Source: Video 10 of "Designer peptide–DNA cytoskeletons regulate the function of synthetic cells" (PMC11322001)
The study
The authors assemble short fibre-forming peptides (Fmoc-FF), with or without DNA strands that crosslink the filaments, enclose them in cell-sized water-in-oil droplets, and study how the crosslinker design affects the droplets. There are no living cells.

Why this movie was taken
It is one of a set in which probe beads are put in droplets with different filament networks. Here the network is A′ (peptide with 0.5 mol% of a DNA crosslinker that forms an 8-base-pair duplex). The droplets have no lipid coat and sit in mineral oil. Green is 1 µm carboxylated microspheres; in the matching figure the peptide network is magenta, but whether it is shown in the movie is not stated. Spinning disk confocal, equatorial plane of the droplet, 1 frame per second for 100 s. The file opens and closes on a black card with a logo, so not all frames are data. Scale and panel layout are not stated.

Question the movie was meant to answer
How do the beads move inside an A′ droplet over the recording, and where are they?

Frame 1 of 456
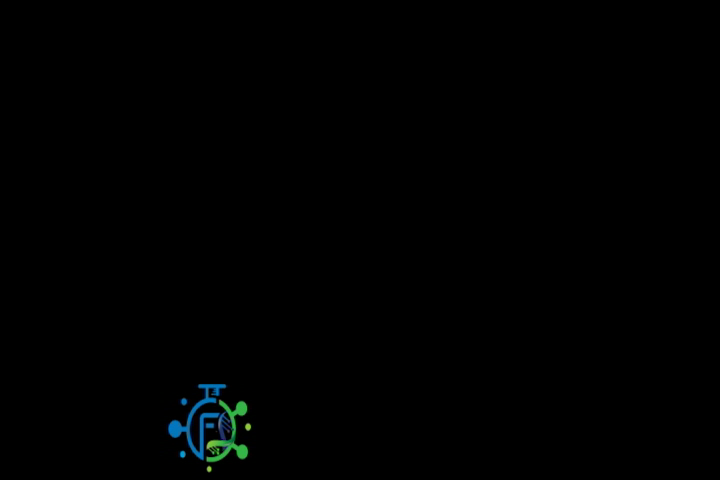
The system is a synthetic cell stripped to a cytoskeleton: a water-in-oil droplet with no lipid coat, filled with Fmoc-FF peptide filaments. Fmoc-FF is known to self-assemble through stacking of its aromatic groups and hydrogen bonding between peptide backbones, giving stiff fibres that entangle into a gel. In the A′ network, 0.5 mol% of a DNA crosslinker is added, and its strands pair over 8 base pairs to tie filaments together. A duplex that short should, in principle, open and re-form at room temperature, so the links are probably reversible, though how fast they exchange here is unknown.

The carboxylated 1 µm microspheres act as passive probes. With no motors or metabolism, heat is the expected driver of their motion, apart from any flow or droplet drift. Beads in open fluid should wander between 1 s frames; beads held in a mesh finer than themselves should only jiggle in place. Their position also matters, because filaments gathered at the oil interface or in the interior could trap or exclude them.

No droplet, bead or network is visible yet: this frame is the opening title card, so it says nothing about the starting state, and bead mobility and location remain open.

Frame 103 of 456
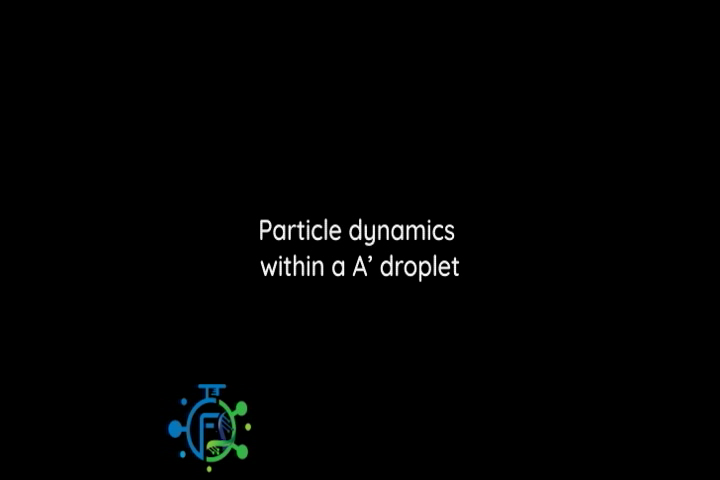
The droplet has not appeared yet: up to this point the movie shows only its title card, which names the subject as particle dynamics within an A′ droplet. The filaments and beads have therefore shown no behaviour, and the elapsed frames don't count toward the 100 s recording. The blank field is not evidence that beads are absent or still.

A benchmark helps for what follows. From the Stokes–Einstein relation, a 1 µm bead in plain water at room temperature should diffuse at about 0.4 µm²/s, which is a typical in-plane step of slightly more than its own diameter each second. Free beads would also drift in and out of the confocal plane. If the A′ filaments form a tight, lasting mesh, the steps should be far smaller and the same beads should stay in focus. Intermediate motion would fit a loose mesh, or links that open and let it relax.

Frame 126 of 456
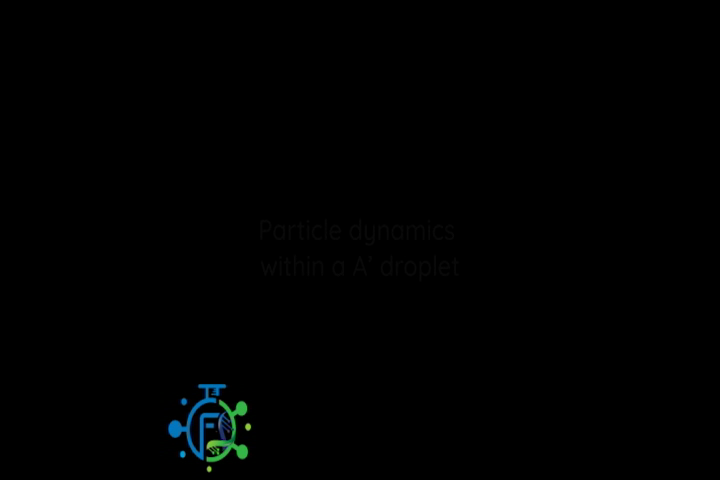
The A′ droplet still has not come into view: only the title card fades out over this interval, so the filaments, DNA links and beads have shown no behaviour. The fading is an edit in the video and says nothing about bleaching or loss of the beads. Whether the network holds the beads, and whether they sit in the droplet's interior or at its oil interface, remains open.

When the droplet appears, the first thing to separate is shared from independent motion. If all the beads shift together, the whole droplet is probably drifting or turning in the oil, or its contents are flowing. If neighbouring beads move in unrelated directions, thermal motion is the likelier cause, and the size of their steps then reports how tightly the filaments confine them.

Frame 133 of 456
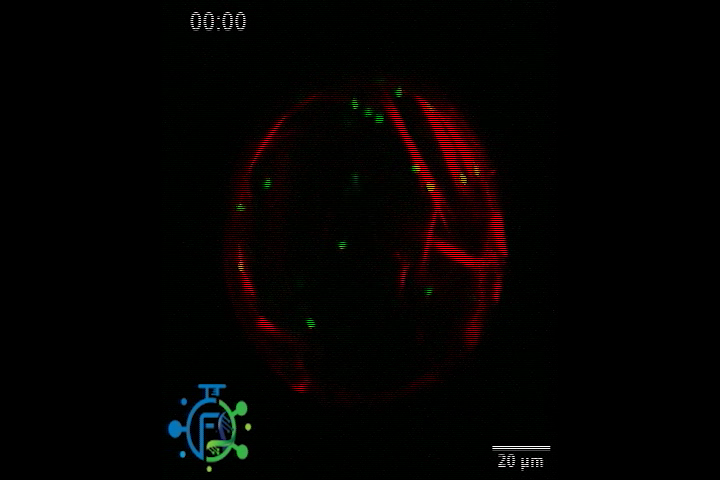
At time zero the A′ filaments have gathered into thick bundles, most of them along the oil interface and through one side of the droplet, leaving much of the interior without visible network. The filament signal, almost certainly the labelled peptide, shows straight struts a few micrometres wide and up to about 40 µm long, which branch and meet the edge of a droplet roughly 100 µm across. These are far thicker than single Fmoc-FF fibres, which are about 10 nm across in some gels (PMC9505424), so many filaments must lie side by side. DNA links may help align them. Bare oil may attract the amphiphilic peptide: in the authors' companion droplet of Fmoc-FF without DNA, peptide also lines the rim, so that placement doesn't require the crosslinker.

The beads occupy several settings: some overlap the struts, some sit at the rim, and others lie in the dark interior. Confinement may therefore differ from place to place. Fine filaments too dim to see could still hold the interior beads. Mobility can't be judged from one time point.

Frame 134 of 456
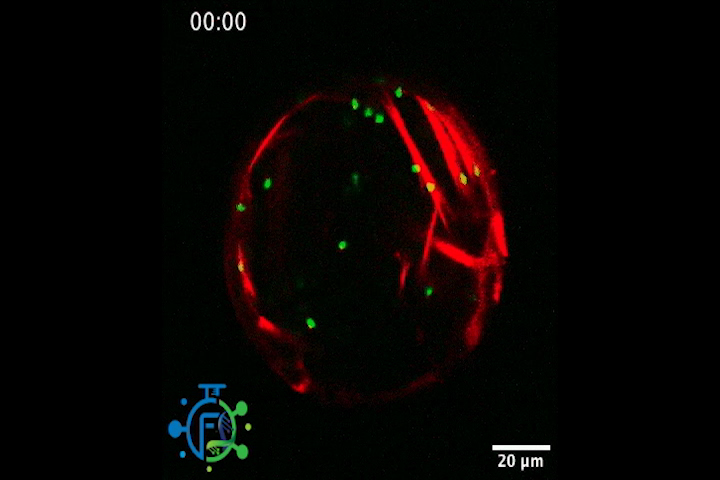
The A′ network and its beads have not moved: the movie's clock still reads 00:00, and every strut and bead keeps its place. The stronger peptide signal is the video's fade-in finishing, not filaments assembling or recruiting more peptide.

The clearer view does sharpen the starting arrangement. Two beads lie along one long strut, one of them half over its edge, and two more sit near the inner ends of the neighbouring bundles. Sharing one thin confocal plane makes close contact plausible, so these beads may be stuck to the bundles or wedged among them, though overlap alone can't prove attachment. Other beads lie many micrometres from any visible bundle, and a few fainter ones are probably out of focus. Both groups share one droplet, which sets up an internal comparison: if only bundles hold the beads, the interior ones should wander more once time advances. If both stay put, an unseen fine mesh becomes more likely.

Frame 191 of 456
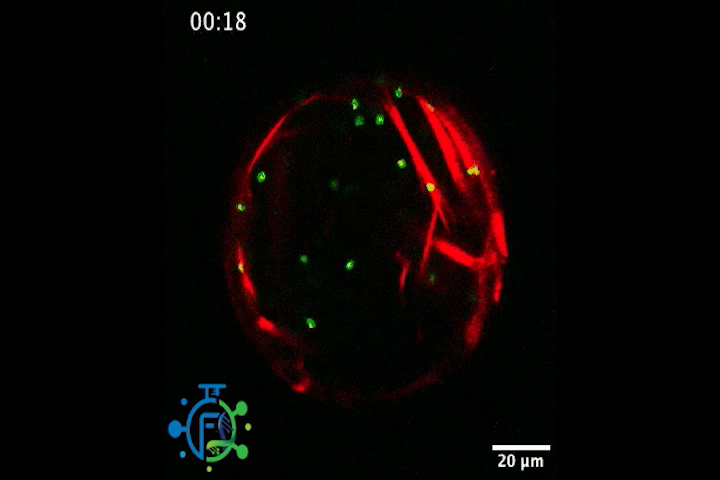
The A′ droplet holds two bead populations: some wander freely in the interior while others stay pinned to the network and rim. Over 18 s the central bead shifts about 6 µm, close to the roughly 5 µm typical of a 1 µm bead in water, and four well-tracked free beads step about 1.2 µm each second, just under the 1.3 µm expected. The interior fluid is therefore probably thin, and any mesh there sparse or wider than the beads. Bundles keep their places and mobile beads take unrelated directions, arguing against droplet drift or one shared flow and favouring heat-driven diffusion. One bead brightens as it enters the focal plane, and another dims.

Contact with filaments doesn't guarantee capture. The bead half over the long strut, which I thought might be stuck, leaves by about 5 µm, while its neighbour farther along stays. Another bead moves between the bundles to join one near the rim. Several rim beads hold still, perhaps caught in peptide or adsorbed at the oil interface. One lower interior bead only jiggles and ends where it began, so local confinement is possible but unproven.

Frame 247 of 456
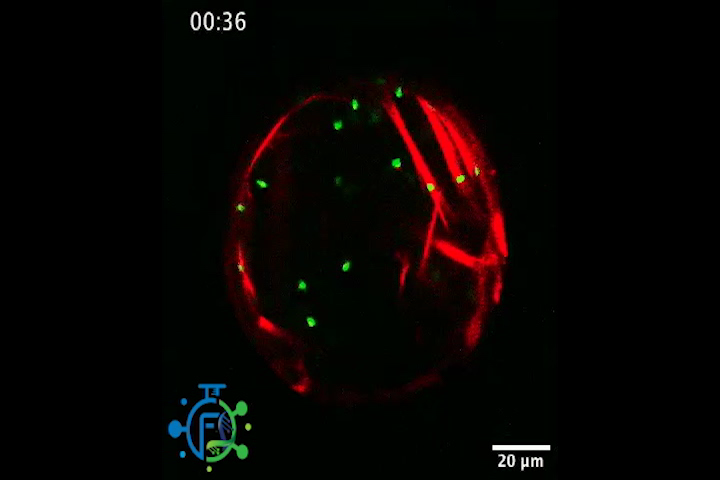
The rim encounter was brief: the bead that had joined another near the rim separates again and moves about 4 µm back to the inner end of a neighbouring bundle, while its partner stays put. Wherever that bead met peptide it had not bound lastingly, so lasting capture probably needs wedging or a sticky patch rather than mere contact.

Interior beads keep wandering independently. One travels about 8 µm, another about 7 µm roughly at right angles to it, and the central bead strays 2–3 µm before ending nearly where it began. Such uneven steps suit diffusion in thin fluid, and a bead near the long strut fades as it leaves the focal plane.

The lower interior bead has now stayed in focus at one place for 36 s, while a bead 11 µm away moved freely. It does not sit still: it slides back and forth over about 2.5 µm along one line but only about 0.5 µm across it. That strengthens local confinement and suggests a short tether or a guiding filament, dim or out of plane, rather than a bead glued down. The bundles and several rim beads remain fixed, so the short DNA links show no visible network remodelling yet.

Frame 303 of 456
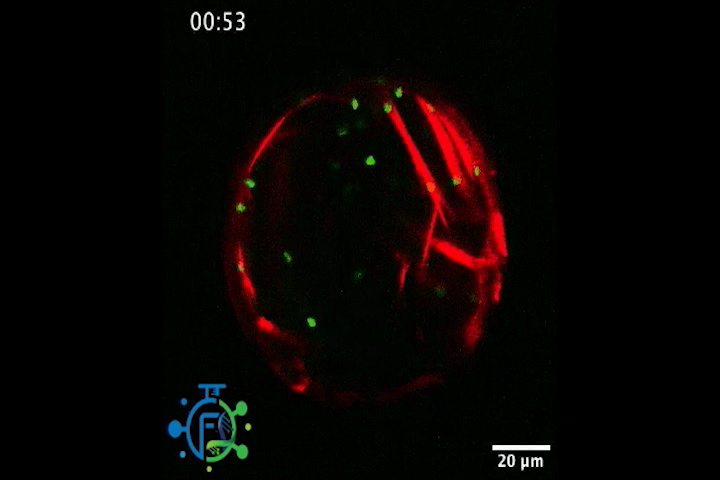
The A′ droplet is still sorting its beads into free and held groups, and two more now reach peptide or the rim. One wanders about 4 µm to the droplet edge by 47 s and stays there through 53 s. A second, first faint and out of plane, brightens as it approaches the outer end of the long strut and is still there at 53 s. Both stays are too short to show binding, since an earlier contact proved reversible. The bead that returned to an inner bundle end has kept within about 2 µm for 17 s, so it may be lodged there for now.

The interior still behaves as thin fluid. One bead moves about 9 µm inward from beside the strut, two lower ones move about 9.5 and 5 µm in different directions, and several dim as they leave the focal plane. The lowest interior bead remains in place at 53 s, strengthening the case for local tethering by something unseen. Bundles show no visible rearrangement.

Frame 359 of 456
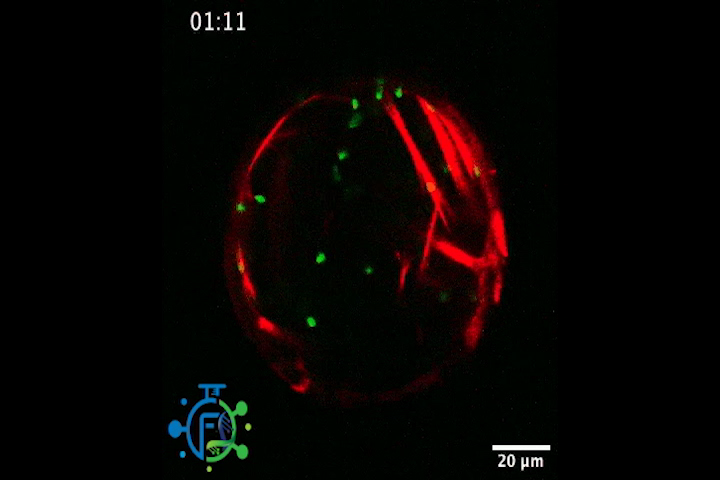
Contact with the peptide network or the rim keeps proving reversible. The bead that reached the rim near 47 s lingers there about 14 s, then moves back inside, ending about 5 µm away. The bead at the outer end of the long strut shifts about 5 µm to the nearby rim. The bead I suggested was lodged at an inner bundle end was not held there: it leaves its place and dims, ending about 5 µm away and probably out of plane.

Lasting capture belongs to a few sites. The bead midway along the long strut, several rim beads and the lowest interior bead still hold position at 71 s, while the bundles show no clear rearrangement.

Other interior beads roam in uneven bursts. The upper central bead stays within about 4 µm for 9 s, then ends about 10 µm from its start; another moves about 11 µm toward the centre. Their directions are opposite and their second-by-second steps unrelated, so no shared flow carries them. Diffusion in water gives about 5–6 µm in 18 s but should exceed 10 µm in roughly one interval of 25, so two such moves among many beads need no extra drive. The upper bead has crossed about 26 µm nearly one way since time zero, however, so a weak local flow there can't be excluded.

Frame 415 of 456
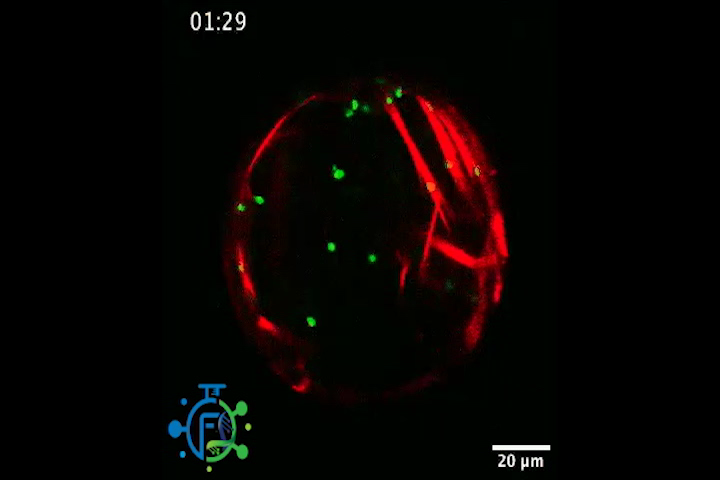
Free beads in the A′ droplet keep diffusing, and two of them meet in the open interior. The upper central bead moves about 5.5 µm deeper while its dim neighbour brightens into the focal plane; they touch near 86 s and overlap at 89 s. Salt that supports DNA pairing probably screens the charge repulsion between carboxylated beads, but a few seconds of contact cannot show sticking.

Another bead rises into focus, touches a rim bead near 85 s, then ends about 3 µm from it. The bead that had left the long strut's outer end for the rim returns to the strut after 86 s, so these contacts are again reversible.

Several lower beads end up 4–5 µm away in a similar direction, opposite to the upper one. Their second-by-second steps are not correlated, so the shared direction is probably chance rather than circulation, and the distances fit diffusion in water. The mid-strut bead, the lowest interior bead and the bundles remain fixed.

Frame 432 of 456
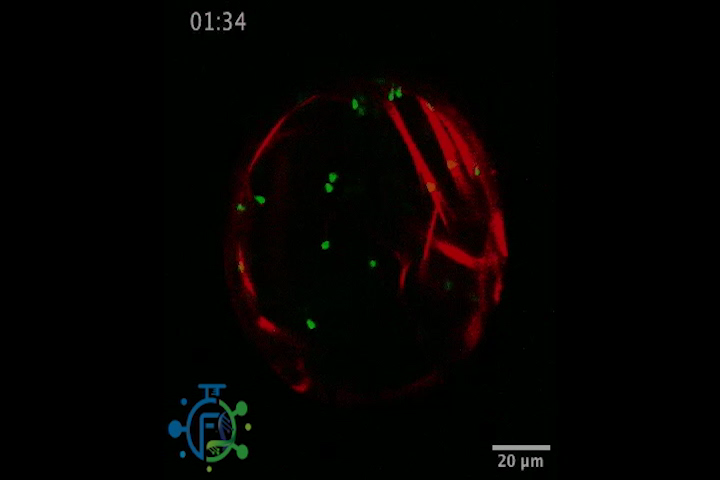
The free beads in the A′ droplet collide without lasting adhesion. The two that met in the upper interior swing around each other and come about 4 µm apart by 92 s, touch again near 93 s, and are apart once more at 94 s. A firm bond would have kept them in contact, so this looks like a chance re-encounter between neighbouring beads diffusing in thin fluid.

The two central beads move only about 2 µm, in different directions. That fits the roughly 3 µm expected from diffusion in water over 5 s and gives no sign of a shared flow. The bead at the long strut's outer end slips 1–2 µm back toward the rim bead, again showing loose contact, while one near the upper rim fades out of focus.

The mid-strut bead, the lowest interior bead and the bundles hold their places. The final dimming affects the clock too, so it is a video fade, not bleaching or filament loss.

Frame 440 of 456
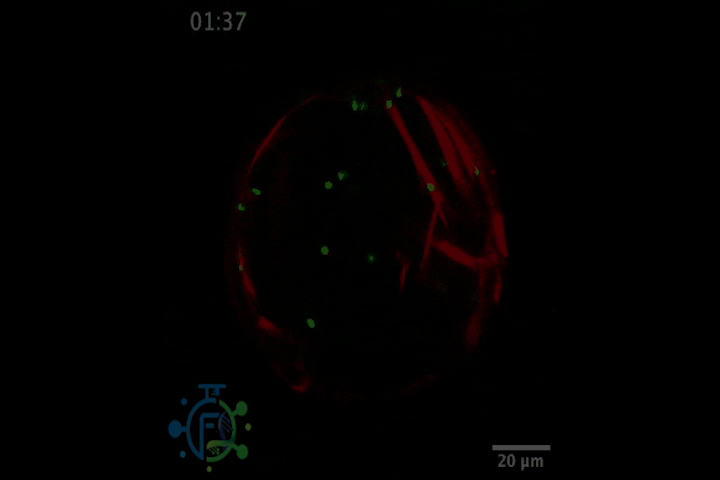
The free beads are still diffusing in thin fluid inside the A′ droplet, and contact with peptide still releases some of them. The bead overlapping a bundle beside the long strut holds through 96 s, as it had for about 10 s, and ends about 2 µm away at 97 s. It had been resting there, or above or below the bundle, and was not firmly bonded to it. At the long strut's outer end, the bead leaves its rim neighbour and settles on the strut tip, about 5 µm from that neighbour.

The upper interior pair draws together again by 96 s, then parts to about 5 µm. That separation fits two beads diffusing independently since they met near 86 s, so no attraction is needed. The central bead steps about 2 µm sideways and comes most of the way back, consistent with the roughly 2 µm expected in 3 s and with no steady flow.

The mid-strut bead, the lowest interior bead and the bundles stay fixed, so lasting capture remains limited to a few sites.

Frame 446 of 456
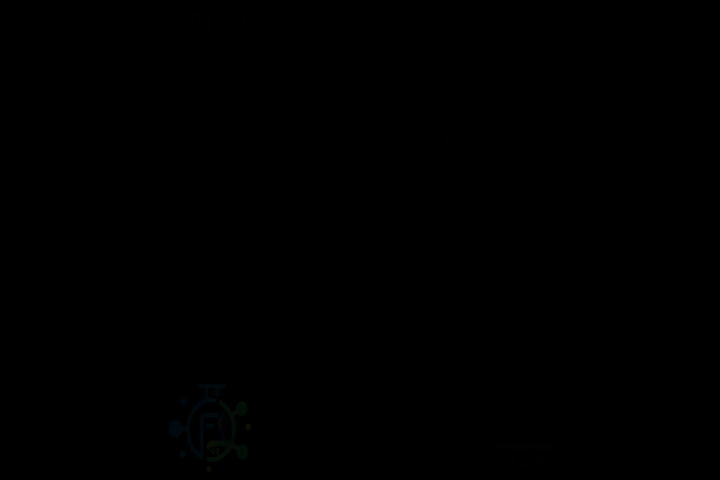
The free beads of the A′ droplet keep diffusing and the held ones keep their places until the video fade hides them. At 98 s the upper interior pair, about 5 µm apart a second earlier, is touching again, and the bead near the rim has stepped about 2 µm, while the central beads barely move. The mid-strut bead, several rim beads and the lowest interior bead are where they were at 97 s. At 99 s the beads are too faint to measure, so their disappearance is not release or loss; what remains of the struts and rim peptide has not shifted.

Over the whole recording, beads in the open interior moved with a diffusion coefficient of about 0.4 µm²/s in the focal plane, against 0.43 for a 1 µm bead in water, and their spread grew in proportion to time up to at least 10 s. Free beads therefore met no mesh fine enough to slow them. The likely reason is that peptide gathered into thick bundles and left large fluid spaces, rather than a fine mesh filling the droplet. Short DNA links may still open and re-form within the fixed bundles, which this movie cannot show. What holds the lowest interior bead remains unknown.

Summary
Fmoc-FF peptide assembles into filaments, and the A′ DNA strands are designed to link them through 8-base-pair duplexes. In this droplet, about 100 µm across, the peptide was already gathered into thick bundles at time zero, mostly along the oil interface and through one side. The rest of the interior showed no network. The bundles kept their places to within 0.1 µm, so assembly happened before the recording.

The beads behaved as two groups. Interior beads wandered independently and moved in and out of focus. Their in-plane diffusion coefficient, about 0.4 µm²/s, matches 0.43 for a 1 µm bead in water, and their spread grew in proportion to time, as in open fluid. The mid-strut bead, several rim beads and the lowest interior bead stayed put. Contact did not ensure capture: one bead left the long strut by 18 s, another left the rim after about 14 s there, and a third left a bundle at 96–97 s. Two free beads met near 86 s, then parted and touched again up to 98 s, with no firm bond. The likely reason for the split is that bundling left fluid spaces far wider than a bead.

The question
The movie answers this well for one droplet in one plane. Beads lie in the open interior, on bundles and at the rim. Interior beads move as freely as in water, with no correlated steps that would show a shared flow, while about seven clear beads stay fixed. Frames 133, 247 and 415 (0, 36 and 89 s) show this best: the mid-strut, rim and lowest interior beads keep their positions while the central beads rearrange. Frames 415–444 show brief bead meetings and a release from a bundle. The authors' companion movies give context. In a droplet of Fmoc-FF without DNA, peptide lines the rim, interior beads move at a similar rate and rim beads are fixed. In an Am-A′m droplet, bundles are spread across the interior and all 20 tracked beads are fixed. The A′ beads therefore resemble the DNA-free case in mobility, though A′ has thicker internal struts. Still missing are motion above and below the plane and more droplets: one droplet per network cannot separate the crosslinker's effect from droplet-to-droplet variation.

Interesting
1. The lowest interior bead stayed in focus at one place through 98 s, though roughly 18 µm from the rim; a free bead should wander about 12 µm. It slid over about 2.5 µm along one line but under 1 µm across it, while other held beads scattered only 0.03–0.2 µm. It is probably tethered to, or guided by, unseen peptide. The authors' z-series of another A′ droplet shows bundles crossing the interior at several heights, so one just out of plane is plausible. I am confident it is held, but not of the cause. A z-stack with higher peptide gain, or pulling it with optical tweezers, would test this.

2. Peptide surfaces held some beads and released others. Beads may be wedged inside bundles, or bundles may have sticky patches. Rim beads are also fixed without DNA, so the crosslinker is not needed there. Reversible contact is fairly certain, the mechanism a guess. Beads with an inert coating, imaged in 3D, would separate the two: wedged beads should stay, adsorbed ones come loose.

3. Bundles were fixed for 99 s although short duplexes should exchange: free 8–9-base strands bind and unbind measurably at 22 °C (PMC10123125). Filament stacking, many links acting together, or anchoring at bare oil may bear the load. The stillness is clear, its cause uncertain. In the authors' heating movie to 50 °C, A′ bundles collect toward one side within about an hour, but DNA-free filaments also rearrange, so melting of the links is not isolated. Photobleaching labelled DNA would measure link exchange; omitting DNA or adding a lipid coat would test each contribution.

